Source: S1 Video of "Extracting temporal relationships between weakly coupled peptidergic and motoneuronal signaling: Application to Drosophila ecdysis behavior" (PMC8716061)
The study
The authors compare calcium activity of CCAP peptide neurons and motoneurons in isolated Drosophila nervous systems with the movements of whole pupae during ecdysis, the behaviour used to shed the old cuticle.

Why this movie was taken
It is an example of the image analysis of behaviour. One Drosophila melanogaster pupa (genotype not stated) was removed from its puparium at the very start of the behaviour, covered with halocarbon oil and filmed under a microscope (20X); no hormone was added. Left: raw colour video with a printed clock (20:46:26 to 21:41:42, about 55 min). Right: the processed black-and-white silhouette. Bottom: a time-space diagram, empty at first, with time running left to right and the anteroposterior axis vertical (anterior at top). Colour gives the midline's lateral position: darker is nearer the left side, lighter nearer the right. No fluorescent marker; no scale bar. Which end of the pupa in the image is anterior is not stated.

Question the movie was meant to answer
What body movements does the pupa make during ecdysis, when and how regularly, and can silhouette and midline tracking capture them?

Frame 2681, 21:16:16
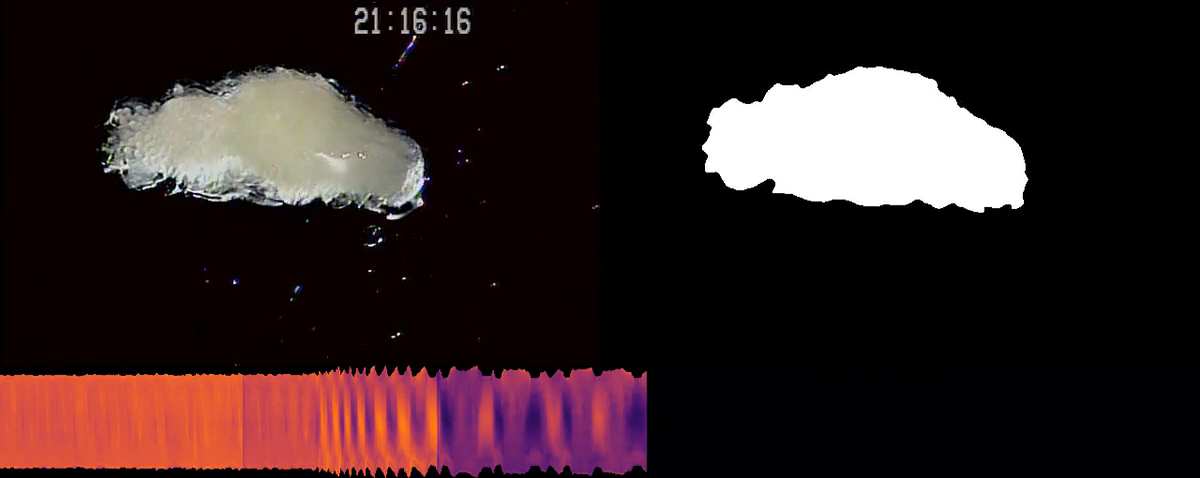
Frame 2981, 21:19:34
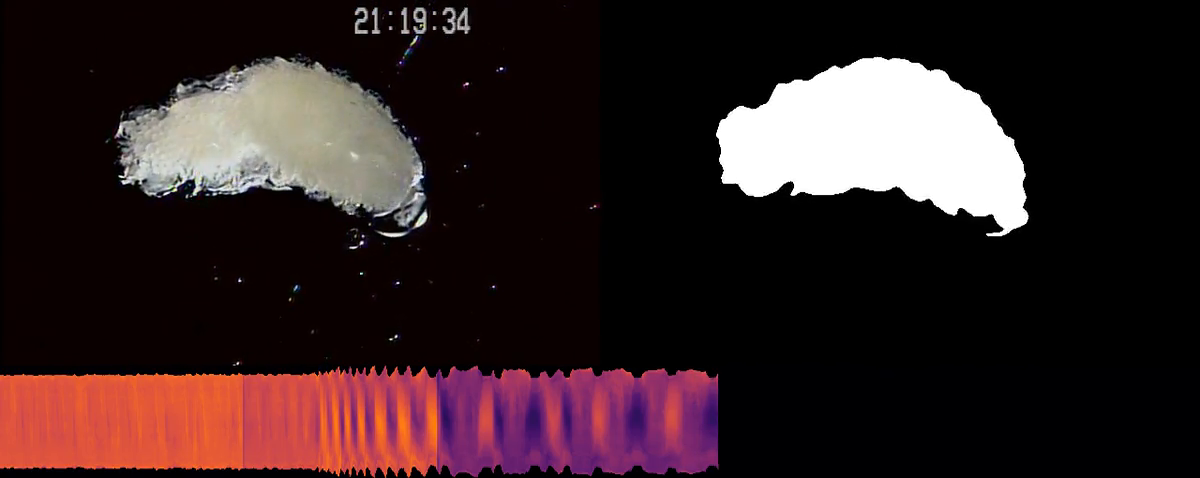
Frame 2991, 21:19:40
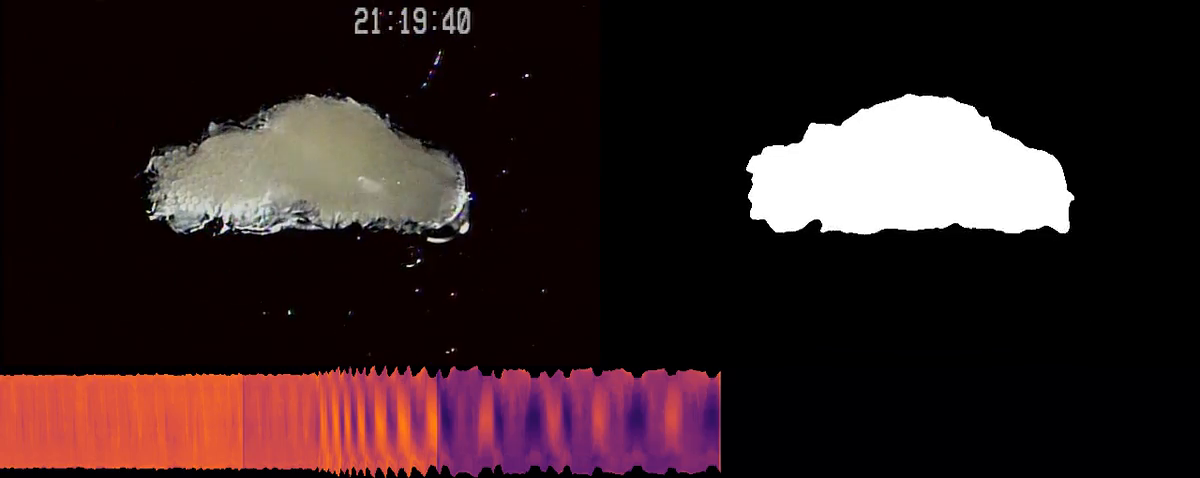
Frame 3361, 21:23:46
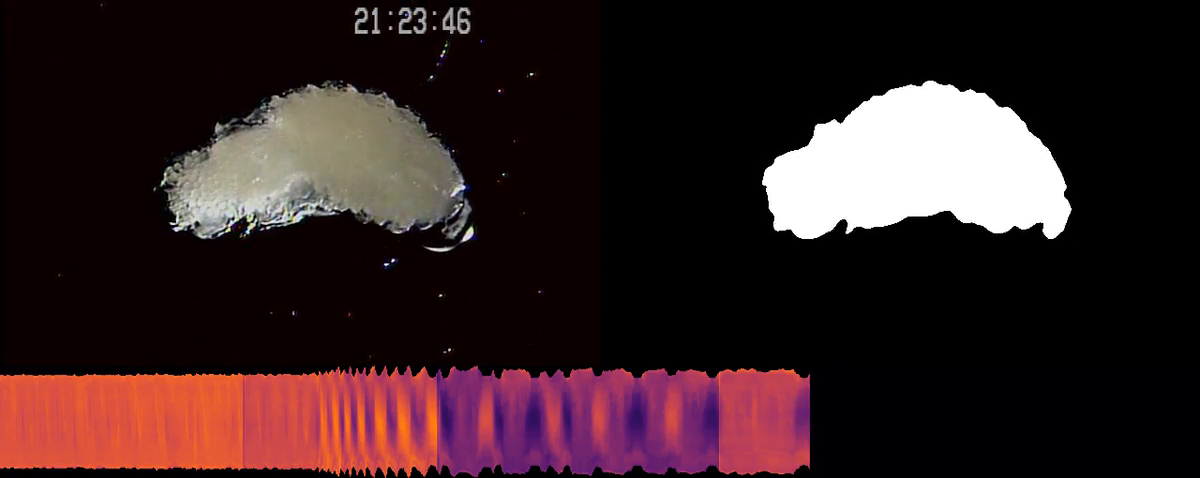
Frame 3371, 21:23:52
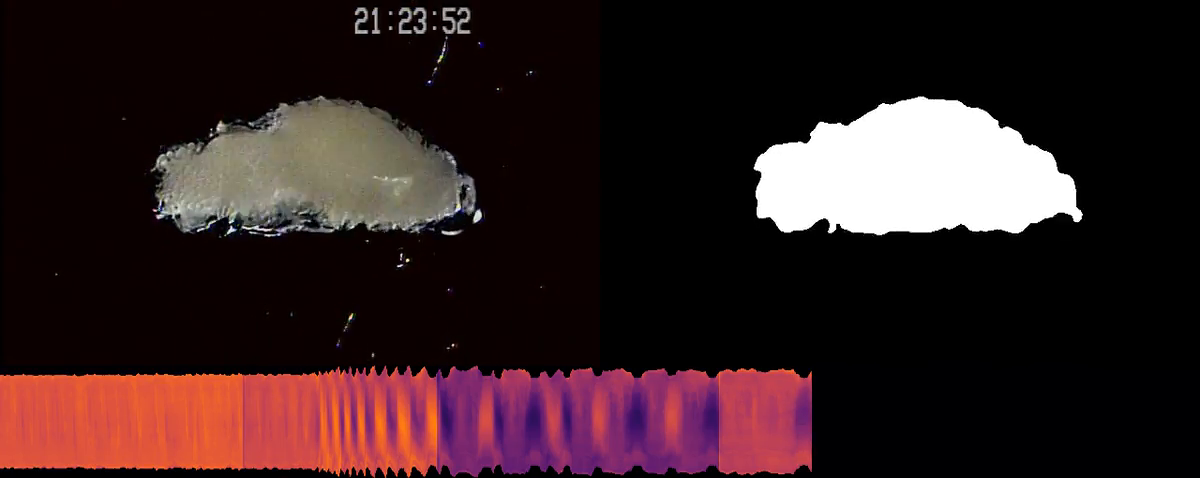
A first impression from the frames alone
A lasting waist sets off a rounded lobe at the pale end, possibly the everted head. Seen: from about 21:10 a small notch sits on one flank near the pale tip. From about 21:19 a step on the opposite flank joins it at a similar level. Both stay at about the same distance from the tip through bends, straight spells and compressions (21:19:40, 21:23:52, 21:25:52, 21:30:41, 21:38:35). The earlier pre-ecdysis dents came and went within seconds and lay farther from the tip, at the cream/pale border, so this is a different structure. My notes said no head outline could be made out. Established: eversion pushes the head out in front of the thorax. Inference: the waist could be the neck, which would make the pale end anterior without relying on wave direction and would conflict with how the map appears to be drawn. A fold of loosened cuticle or an appendage edge is the main alternative. The second flank's step sharpens well after the length gain, so head shape may mature long after the first push.

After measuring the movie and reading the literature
Head pops out at the unexpected end
In this one fly pupa a lasting neck, and then two oval, eye-like regions, appear at the pale left end when swinging starts, so that end is almost certainly the head, yet the movement map drawn from it puts the opposite end on top, which the paper calls the front.

No head or eye marker, close-up or second movie exists, so identities rest on shape, place, timing and wave direction in one pupa.

The rounded lobe at the pale end is almost certainly the newly everted head. Before swinging, the screen-left end is a blunt block; the shallower of its two flank dents has a median depth of 3.2 pixels. At the first swing, frames 1315-1333 (about 21:01:03-21:01:15), both flanks indent together to 8-9 pixels about one sixth of the body length from the tip, and the body becomes about 10% longer. The waist is then present in every measured frame and deepens to about 12 pixels. It drifts about 10 pixels from the tip overall, but later varies only 3-4 pixels through bends and compressions. The opposite end shows only brief dents.

So the first reader was right about a lasting waist and a possible neck, but wrong about timing. The waist is two-sided from the start, 9 to 18 minutes earlier than reported, and no second side sharpens late.

Raw colour frames show two translucent ovals along the lobe's sides from about frame 1567, then granular spheres filling it. Eyes and fat cells are likely but untested identities.

Wave direction is an independent test. During swinging, screen right leads in 14 of 16 bends, and published swings run from tail to head, so left is the head. Pre-ecdysis agrees weakly (35 of 47 events, 12 opposed). After swinging the direction is mixed: right leads 7 of 12, then 12 of 32. That gives no support, although published waves also change direction after eversion.

This conflicts with the paper's map for this movie. In 5 of 5 time windows the map's top rows follow the screen-right midline (r 0.80-0.96) and its bottom rows the screen-left. The top is therefore the tail, whereas the caption calls it anterior and the text says peristalsis starts at the front. Earlier papers, including the one cited for the method, describe anteriorly directed movements. An inverted axis label is the simplest reading; how it arose is unknown. All six Fig 10b maps show descending swing stripes by eye, but whether they are reversed cannot be tested without their movies. Periods and durations in Fig 11 do not depend on which end is labelled anterior.

Head eversion near the start of swinging is established; PMC4581697 is the nearest paper opened. What is left as new is the anatomical check that the example map's head-tail axis is probably reversed, in one animal.

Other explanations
1. Fold of loosened cuticle, about 2%. For: loose cuticle at the tip; notch drifts about 10 px. Against: nearly fixed through bends, both flanks together, opaque granular contents, paired ovals.
2. Waist outline partly made by wing or leg bases behind the head, about 30% as a contributor. For: blisters begin right behind it; a second lower-flank concavity at about 75 px. It would still mark the head-thorax boundary.
3. Lobe is the tail, about 2%. For: post-swing waves are mixed. Against: paired ovals, appendage-like edges at this end, 14 of 16 swings arriving here last.
4. Segmentation artefact or stage move, under 1%. The raw colour frames show the notch; the stage shift near 2990 is long after onset.
5. Bubbles instead of eyes, about 10%. For: Fig 9a has a large bubble. Against: two symmetrical ovals that keep their places for minutes, with grey texture inside.
6. The map only looks reversed because of my column matching, about 3%. Against: length r 0.94 and mid-section colour r 0.97, 5 of 5 windows agree, and the map's own stripes lead at the top. A weaker test by the map's edges gave r 0.58-0.62 for the reversed and 0.12-0.14 for the labelled orientation.

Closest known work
Nearest: PMC4581697 (opened, passages): puparium-free pupae in halocarbon oil; anteriorly directed pre-ecdysis contractions, then swinging and head eversion within about 1-2 min (1.2 ± 0.3 min in one control set; 2.8 ± 1.8 min at 18°C). Same: eversion near the start of swinging. Differs: no outline tracking reported in the passages read; here the waist appears with the first swing, in one animal.
PMC8331185 (opened, passages and section): head before and after eversion (Fig 8D legend); tail-to-head waves in pre-ecdysis and swings, reversing afterwards. In the puparium, muscle imaging. Source of the direction test.
PMC5158135 (opened, passages): paper cited for the recording method; pre-ecdysis is 'slow anteriorly directed movements' and ecdysis everts the head. Conflicts with the 2021 text on direction.
PMC8464599 (opened by keyword): fat body dissociation; no head-eversion passage.
Left as new: only the mismatch between this movie's anatomy and the map's axis label. Filling of the pupal head by freed fat cells is remembered as classical but was not located, so no novelty is claimed.

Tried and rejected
- Late onset (21:10, then 21:19): rejected, both flanks by 21:01:15.
- Map edges against tip positions: weak because the map is centred (r 0.58-0.62), replaced by colour against local midline.
- Pre-ecdysis direction: 35 of 47 usable events led by screen right, 12 by left; 10 more of 57 too weakly correlated. Pooled correlations at the ends are only about 0.4-0.5 and frames 1001-1300 gave no consistent lag. Kept as weak support.
- Post-swing direction as support: rejected, mixed (7 of 12; 12 of 32).
- Two of 16 swings run the other way, at the first extremum (1348) and the last (1949), with large lags (24 and 15 s) that may be matching to the wrong swing; kept as counter-examples.
- Absolute lobe colour: confounded by camera changes near 1423 and 2990.
- Measuring stripe slope in Fig 10: figure files are not readable by script; judged by eye, not blind.

